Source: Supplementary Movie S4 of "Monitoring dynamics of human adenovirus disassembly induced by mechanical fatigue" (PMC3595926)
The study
The authors scan single unfixed human adenovirus particles on mica, in buffer at 20°C, again and again with an atomic force microscope (jumping mode, about 100 pN, below capsid rupture force). The repeated loading both stresses and images the particle. Mature (wild-type) and immature particles are compared.

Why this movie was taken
It follows one immature particle of the mutant ts1, in which the viral protease does not cleave its capsid and core precursor proteins. There are no fluorescent markers; the images show surface height. Title cards introduce sections, including 3D rendered topography. The file ends with a time cumulative disruption map: darker grey means shell lost earlier; red, green and blue contours mark areas lost early, at medium times and late. Pale red dashed lines are not explained. Raw images are 128 × 128 points over 300 × 300 nm, roughly 3 min each; this particle's exact timing and scale are not known.

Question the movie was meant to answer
How does the shape of an immature particle change during repeated scanning, and where and when is shell material lost?

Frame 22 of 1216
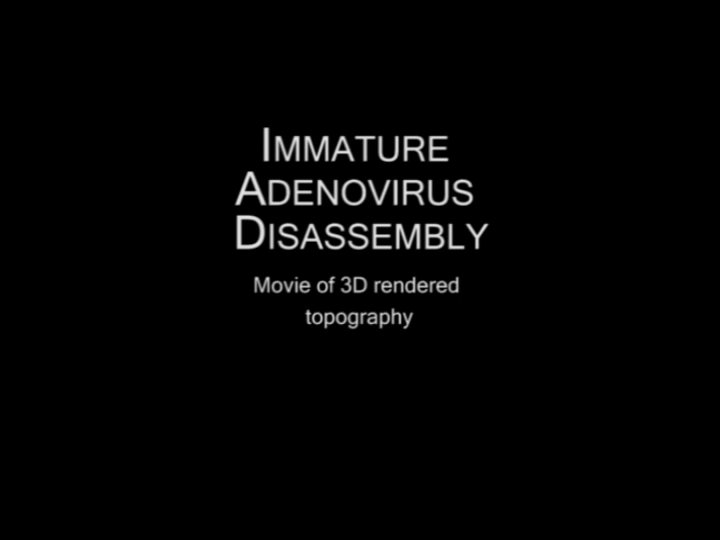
The virus here is an immature human adenovirus, a shell about 95 nm across packed around a double-stranded DNA genome. In adenovirus generally, 240 hexon trimers form the icosahedral facets and a penton, a penton base carrying a fibre, plugs each of the 12 vertices. Minor proteins such as IIIa, VI, VIII and IX help hold the shell together, while proteins VII, V and mu condense the DNA inside.

Normally the viral protease cuts several shell and core precursors after assembly. This loosens the core and primes the particle to shed pentons and release the membrane-disrupting protein VI during entry. In ts1 those precursors stay uncut; in other work, such particles enter cells but fail to uncoat properly and do not escape the endosome. Their core is also more compact and more tightly tied to the shell.

The experiment replaces the cues of the cell with repeated gentle loading by the tip, each push too weak to break the capsid at once. It asks whether fatigue frees vertices first, or whether the uncleaved proteins make the shell hold on and then fail differently.

The frame is only a title card announcing disassembly in rendered topography, so the particle's starting state, including whether its shell is intact, cannot yet be judged.

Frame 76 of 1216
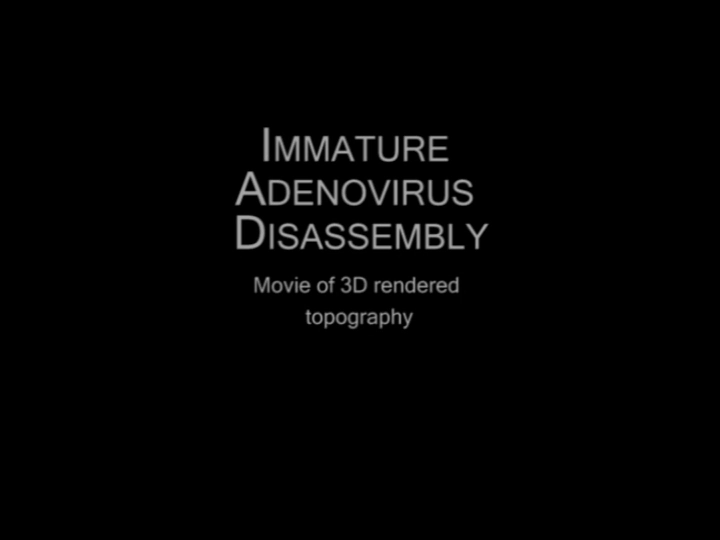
The virus has not yet come into view: the same title card is fading out, so this interval says nothing about whether the ts1 shell has begun with all its pentons or has already lost some. The fading is a video transition and does not represent any scanning time or loss of shell material.

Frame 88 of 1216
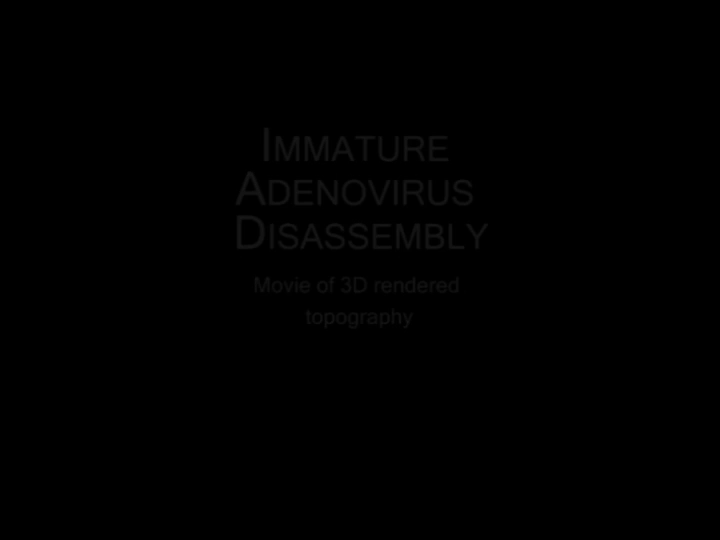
The virus is still out of view: the title card has faded almost to black, and no capsid surface has appeared, so the state of the ts1 shell remains unknown and no loss of pentons or hexons can be inferred. The first topography will matter as the baseline, because any vertex already missing at that point would reflect damage from purification, adsorption to mica or earlier scans, and only later losses could be assigned to the fatigue followed here.

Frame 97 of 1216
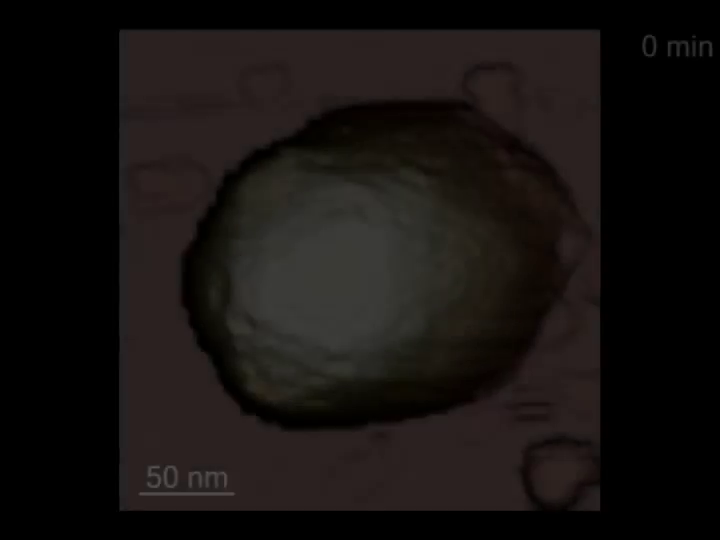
The immature capsid starts as a tall, continuous mound on the mica, labelled 0 min, with no obvious hole or missing vertex on its exposed surface. The dim fade-in and a saturated top could still hide a lost penton. By the 50 nm bar the particle spans roughly 165 by 195 nm, about twice the real shell. Broadening by the tip and perhaps flattening on the mica would add to the outline, but so large an excess also makes the printed scale doubtful, so height and local relief are better guides than size.

The high plateau is probably an upward-facing facet, but it sits to one side and falls gently along the opposite flank. That asymmetry could come from tilt, tip shape or shell already weakened there, and one scan cannot separate these. Small low patches lie on the mica around the particle, possibly shed capsid protein or other contaminants. If so, they were there before this baseline and cannot be counted as fatigue losses.

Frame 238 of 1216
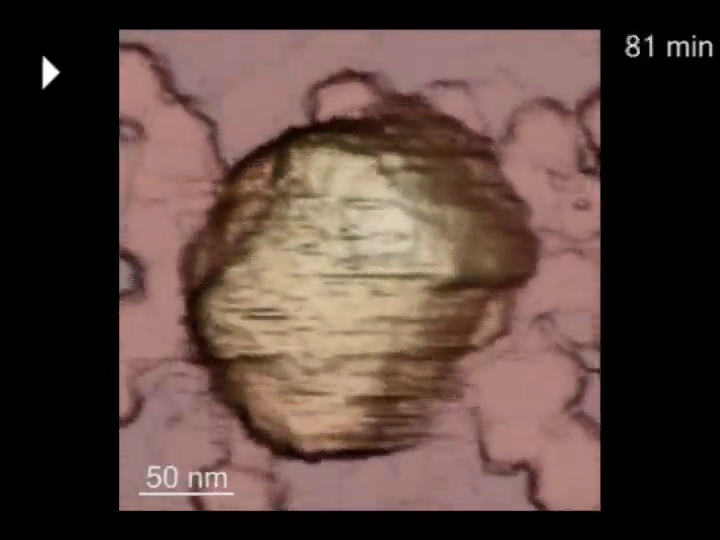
The immature capsid resists repeated loading for nearly an hour, then fails abruptly. By 8 min a small cleft has opened at the rim of the high plateau. It lengthens and deepens over the next 20 min or so, then changes little through 53 min, when a fainter groove has also appeared on another part of the rim. One local defect therefore does not immediately unzip the shell. The cleft could be a vertex that lost its penton, leaving neighbouring hexons less supported, but a crack between facets is also possible at this resolution.

The main failure comes within about one scan: a step crosses the plateau at 56 min, and by 59 min the plateau is broken, the flank beside the cleft is ragged, and less than half of the highest surface remains. By 70 min almost none of it is left. By 81 min the surface is streaked and one lower flank is cut back, while another flank stays standing. Spreading low patches on the mica are probably shed hexons and other capsid protein. The streaks suggest loose material dragged by the tip, perhaps exposed core. A substantial mound remains, which fits a compact ts1 core still bound to shell, though topography alone cannot distinguish core from capsid.

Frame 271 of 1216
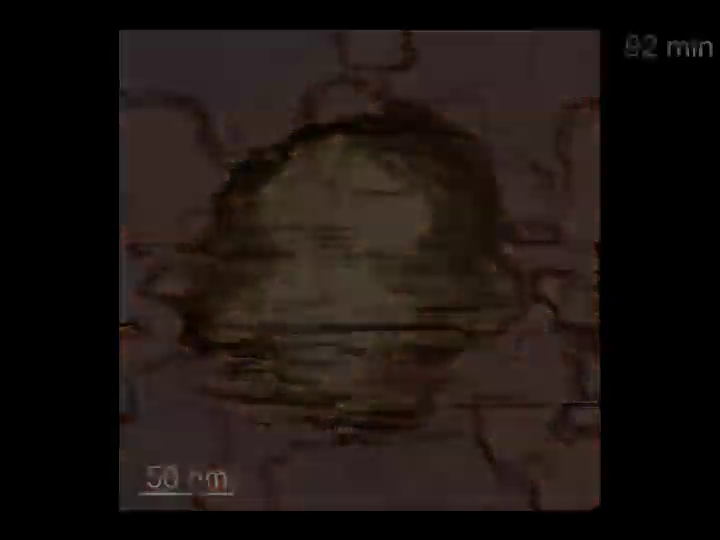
The damaged particle keeps losing material after its main collapse, now from several sides, yet does not fall apart. At 84 min the highest patch and the flank that had stayed standing are still there, while the opposite rim turns ragged. By 90 min that flank is cut back and the summit is lower. This was probably the release of a sizeable piece of shell, since hexons that lose neighbours on one side are held by fewer contacts. From 90 to 92 min the summit barely changes, but the lower flank frays further and low deposits remain around the particle.

More streaks cross the particle, so the tip is probably dragging loose capsid protein or exposed core, and outlines there are unreliable. The remaining mound fits a cohesive core: in other work, disrupted ts1 particles keep compact cores, probably because uncleaved precursors hold DNA and shell together. Attached shell could contribute too. The final dimming is a video fade at 92 min, not further loss.

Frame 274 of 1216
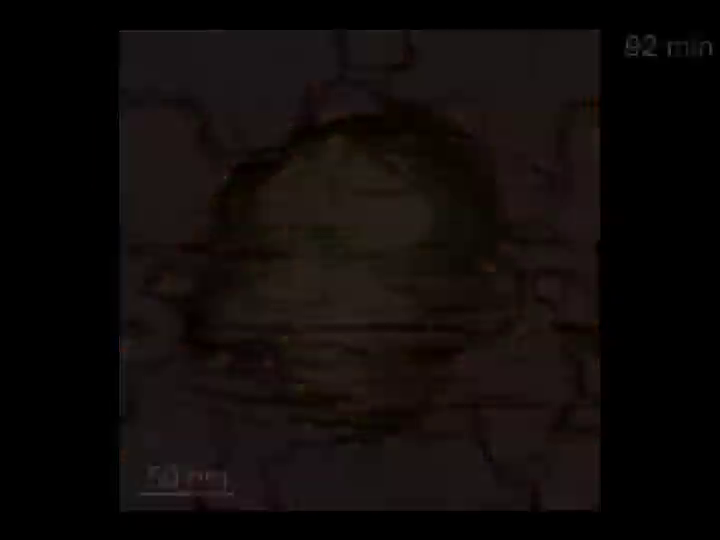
The immature particle did not visibly change in this interval: the clock stays at 92 min, the same broken mound and surrounding deposits are present, and only the video fade deepens. The small differences between these dim images come from the fade and compression, so they are not further loss of hexons or core.

This last view of the sequence leaves disassembly incomplete, with a substantial mound still attached to the mica after the shell has been breached and cut back. That fits uncleaved precursors keeping the ts1 core compact and bound to shell fragments, but this movie cannot show whether the core would eventually have dispersed under more loading. Height alone also leaves open how much of the mound is core and how much is capsid that never detached.

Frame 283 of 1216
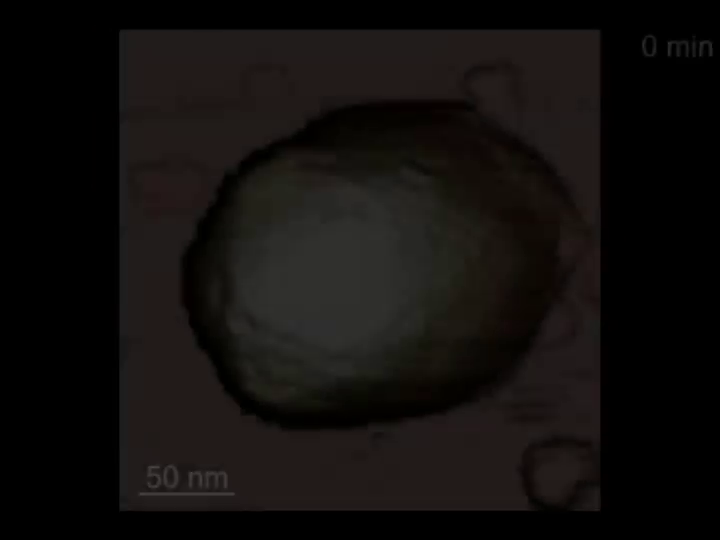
The virus has not reassembled: the sequence has restarted from its 0 min scan, with the same asymmetric mound. An immature capsid stripped this far would not be expected to rebuild on mica, so the return of a smooth surface is a replay, not recovery.

Seeing the end state and the baseline together does show what fatigue removed. The ts1 particle began as one continuous rise with a broad, smooth plateau and a long sloping flank. By 92 min that plateau had given way to a lower, streaked summit, and the sloping flank seemed shorter, although drift of the scan could shift the outline. Only a few isolated patches surround the intact particle, whereas deposits nearly ringed the broken one. This strengthens the earlier reading that most of them were shed during scanning, probably as hexons and other capsid protein, though height cannot identify which molecules they are.

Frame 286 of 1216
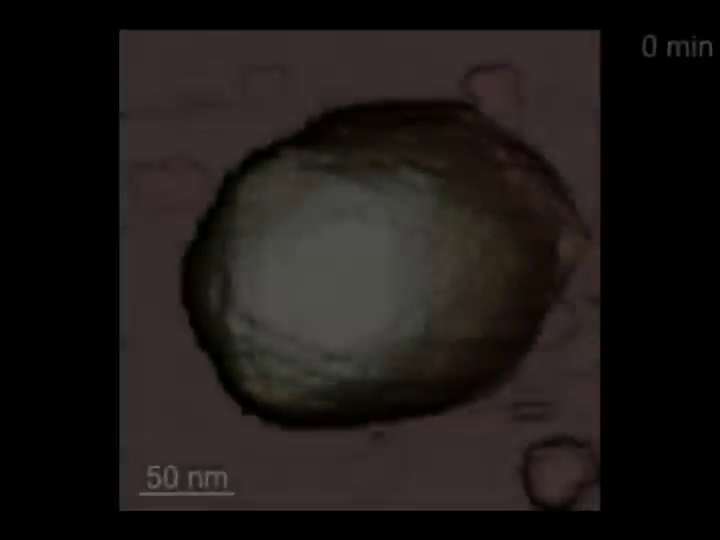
The immature capsid does not change here: the clock stays at 0 min and the replay of the same baseline scan is only fading in, so no scanning time passes and no shell is lost or regained.

The clearer view does qualify the description of the starting plateau as smooth. Its centre is featureless, probably because the height scale saturates there, but shallow grooves and small ridges run along its rim, and a small oval mark lies on the steep side away from the long sloping flank. They could be the edge where two facets meet, a vertex region seen obliquely, or just line-to-line scan texture, since single hexons are not resolved. None amounts to a hole. The oval mark lies close to where the cleft seen by 8 min opens, so fatigue may have widened a vertex that was already weak, but drift between scans prevents an exact match.

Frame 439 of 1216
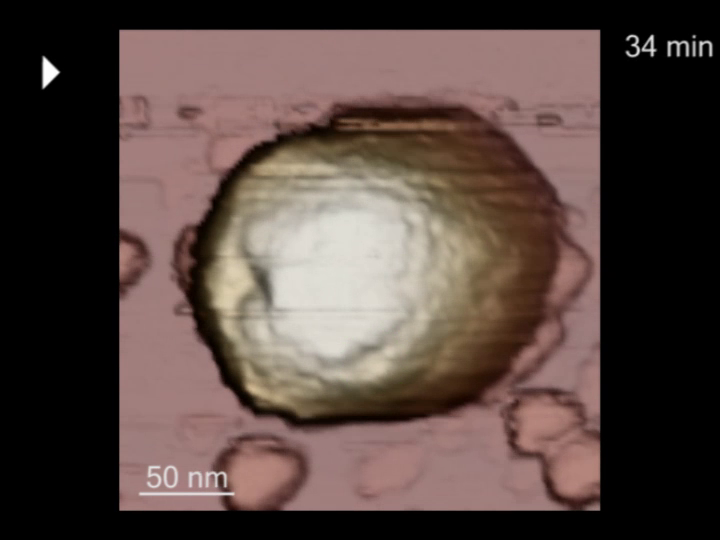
The immature capsid is failing from its vertices. A pit at the rim of the high plateau, marked by the authors as penton release at 8 min, becomes a longer gap by 14 min, marked as void nucleation. Losing a penton probably leaves the five surrounding hexons with fewer contacts, so repeated loading can loosen them. The shell around the gap nevertheless holds: it deepens and changes shape by 20 min but spreads little by 31 min, when a second penton release is marked elsewhere on the rim, with only a subtle dip. The view first labelled 34 min still shows mainly the 31 min texture, so it adds no independent evidence.

The marked sites favour lost vertices over a crack between facets, and in other fatigue experiments adenovirus also begins by losing the pentons around its topmost facet [PMC10081844]. The first pit lies on the steep side where an oval mark was visible at baseline, so a pre-existing weak point remains possible. More patches now lie on the mica, probably including shed capsid protein, but none can be traced to either vertex.

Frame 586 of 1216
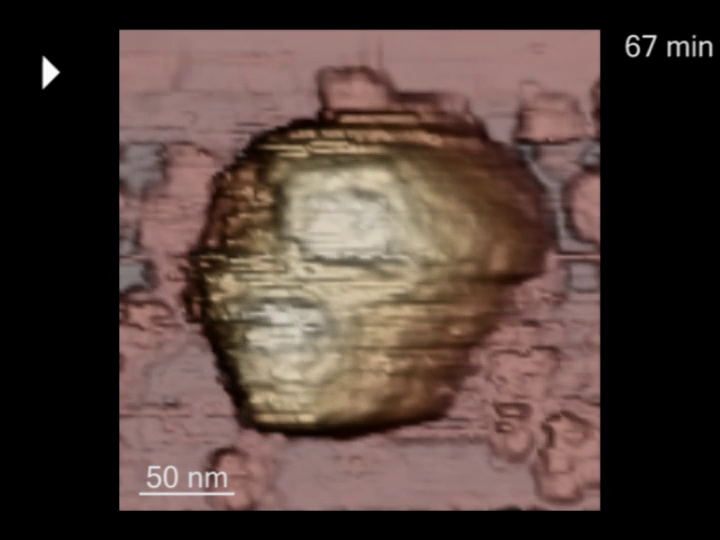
The immature capsid passes from losing single vertices to breaking in large pieces. A third penton release is marked at 39 min, at another point on the plateau rim, yet through 53 min only the gaps deepen slightly and the shell between the vertices still carries the load. The three marked sites form a roughly equal-sided triangle, as the vertices of one upward facet would. By the printed bar they are about 80 to 100 nm apart, whereas neighbouring vertices of a 95 nm shell are only about 50 nm apart, so the scans' bar probably exaggerates lengths.

At 56 min a void is marked along a lower flank, and a step crosses the plateau from there toward the first gap. By 59 min the plateau is broken and the flank beside the first gap is ragged. At 67 min the authors mark cracking at the trough that now separates two peaks, and part of the long slope is missing. Cracks probably linked weakened vertices, freeing groups of hexons together. The step and trough run nearly along the scan lines, so a piece lost mid-scan could shape them too. Spreading deposits suggest released capsid protein, possibly with some core.

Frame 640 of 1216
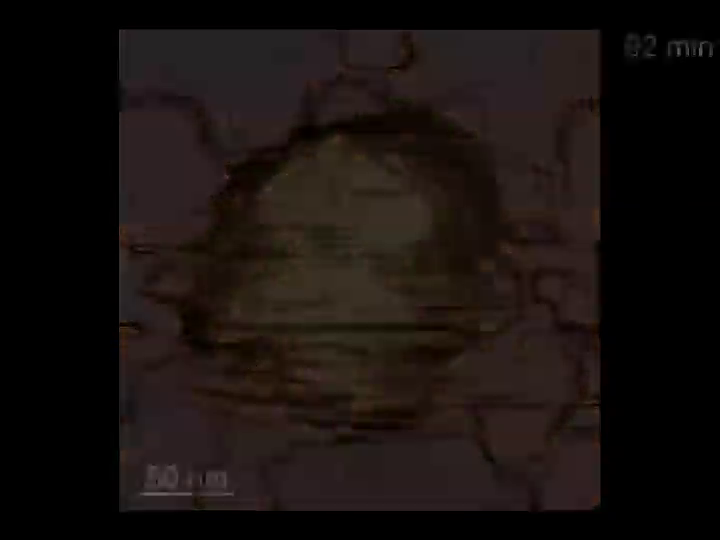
The immature particle now erodes from its standing remnants, one piece at a time. One of the two peaks at 67 min is reduced to a remnant by 70 min and gone by 73 min, leaving its base as a streaked slope, while the other peak shrinks to a narrow ridge by 87 min. The flank beside that ridge still projects at 87 min but is cut back by 90 min, when the ridge has also lost its highest part. Shell islands with free edges on several sides probably share the load among few hexon contacts, so each goes soon after its neighbours.

Streaking spreads across the end away from the ridge, which frays into the mica by 87 to 92 min. The tip is probably dragging loosened capsid or exposed core there. Deposits have merged into broad low sheets by 73 min, suggesting shed protein, perhaps with some core, adsorbs nearby. Yet a wide mound persists, still consistent with a cohesive ts1 core. The darkening after 92 min is a video fade.

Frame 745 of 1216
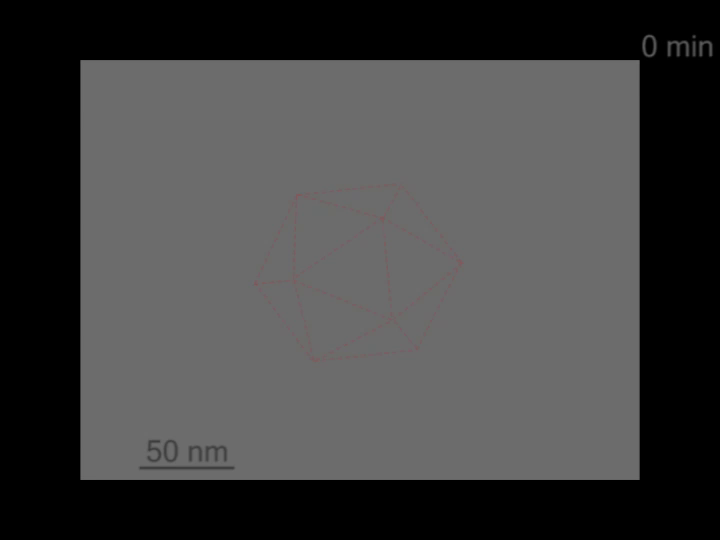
The immature capsid has lost nothing yet on this map: the clock is back at 0 min for the cumulative disruption section, and the uniform grey field is only fading in. This is a reset of the record, not a repaired virus, and material missing before the baseline scan would not appear.

The dashed lines are probably an icosahedral shell fitted to the particle, seen nearly down a threefold axis. Three vertices surround a central facet, six lie around the outline, and the other three would face the mica. It spans roughly 93 to 110 nm by the bar, and its inner vertices lie about 53 to 57 nm apart, both close to a real capsid. The three penton sites marked in the scans form a matching triangle but measure 80 to 100 nm apart there, so the map is probably drawn smaller under an equally long bar. Lengths read from the map are therefore more believable, and the width of the scans cannot all be put down to tip broadening. The fit also supports reading the plateau as an upward-facing facet.

If the penton releases marked at 8, 31 and 39 min belong to that facet's three vertices, losses should begin there, where the tip loads the shell most directly; the fit alone cannot show this.

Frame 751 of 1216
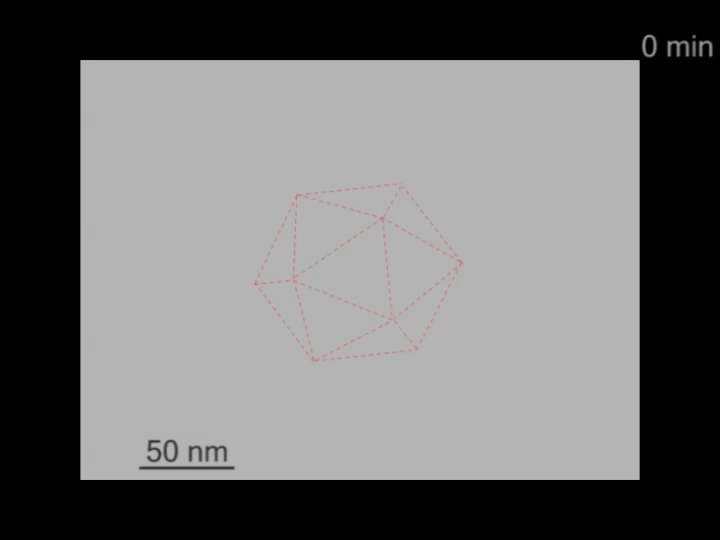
The immature capsid has not changed: the clock stays at 0 min and the map is only finishing its fade-in. The lightening of the grey is therefore not shell being regained, even though darker grey on this map encodes earlier loss. No contoured area of loss is present yet.

The clearer outline supports the earlier reading of the dashed lines. The six outer vertices lie about 1.6 times as far from the centre as the inner three, as expected for an icosahedron seen down a threefold axis. In such a pose ten of the 20 facets face upward. The central one lies flat under the tip, three slope away from it, and six are steep. Loss from the steep facets will probably be located less accurately because of tip broadening, and loss from the ten facets turned toward the mica would be largely hidden, so the map can describe only the exposed half of the shell.

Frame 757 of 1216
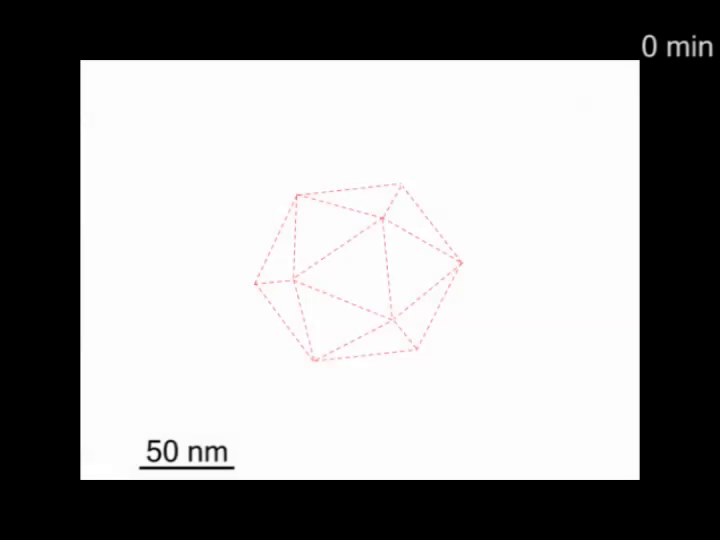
The immature capsid is still undisturbed on this map: the clock stays at 0 min, no contoured area of loss has appeared, and the fitted icosahedron has not moved. The fully faded-in field is blank white, the state in which no shell has been lost.

A blank map means no loss since the first scan, which does not prove that all 12 pentons were present then. It does set up a useful test. If pentons are the weakest units in ts1 as well, the first losses should be small and sit at fitted vertices, probably around the central facet. Large early patches inside facets would instead point to hexons failing without prior vertex loss.

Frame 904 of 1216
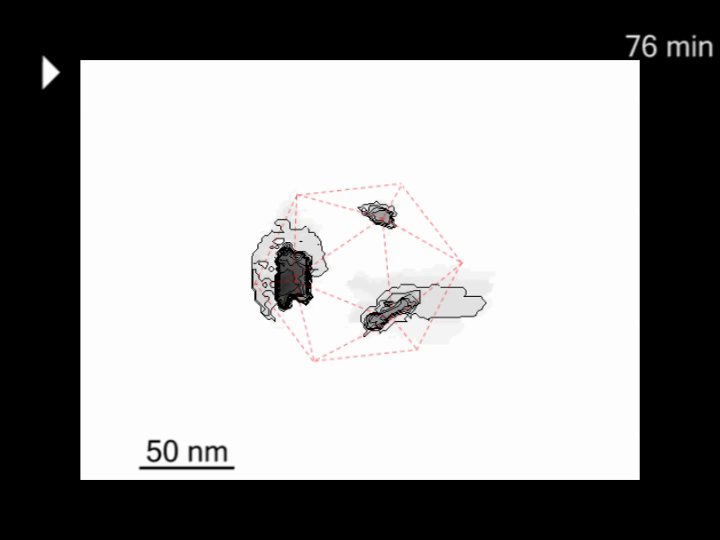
The immature capsid fails first at the three vertices around its upward-facing facet, as expected if pentons are its weakest units. Loss lies at one vertex by 8 min, reaches a second between 34 and 39 min and the third between 45 and 50 min. That is the order of the marked penton releases, although the last two register several minutes after their marks. The first gap grows to roughly 20 by 35 nm by 39 min, too large for a penton alone. A blunt tip tends to narrow pits rather than widen them, so it probably includes neighbouring hexons, although drift could smear its edges. It then grows by only about a tenth through 62 min; its darkening reflects time since loss. The third gap reaches only about a quarter of that area, closer to a single penton.

From 64 to 76 min, broad new losses surround the first two vertices while the third stays small. Hexons beside older gaps have probably lost enough contacts to leave in groups. The areas remain separate on the map although cracking was marked in the scans at 67 min; a crack need not remove shell, so it could precede the recorded loss. The second area stretches along the scan lines past the fitted shell, so tip broadening or dragging probably exaggerates its extent.

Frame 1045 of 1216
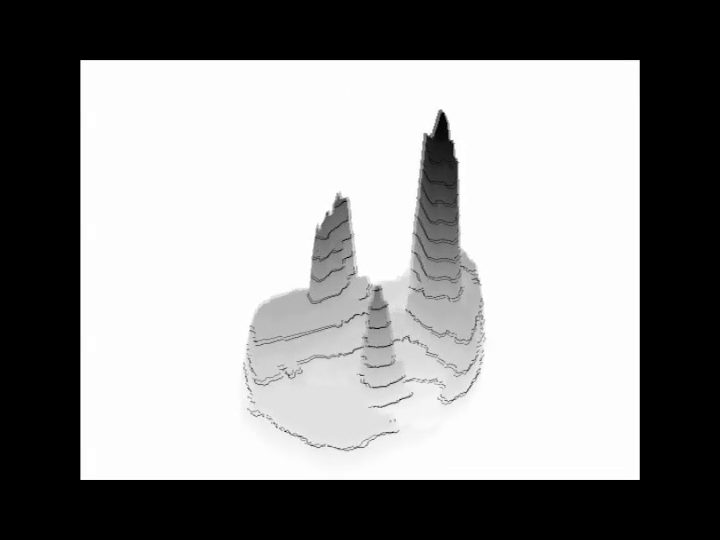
The immature capsid loses most of its exposed face in the last quarter of an hour. Through 76 min its losses were mostly around vertices and covered less than 40% of the final area. From 79 to 81 min the first two join across the central facet, and by 87 min loss covers most of that facet. A remaining flank, probably the one seen cut back in the scans, begins to register at 84 min and is contoured by 90 min. This joining fits the cracking marked at 67 min, with removal of shell following the crack. With few intact contacts left between gaps, hexons probably then detach in groups. The loss reaches past the fitted shell and follows scan lines, so tip broadening and dragging probably inflate it.

The rotating view turns loss time into height: the spires are the oldest losses, not material standing on the virus. Three steep spires on a low, broad base show that damage stayed confined around the vertices for long before the shell failed cooperatively. Only the smallest spire is near penton size; the tallest is wider because hexons probably left there too. The map shows where shell went, not how deep, so a ts1 core may still lie beneath.

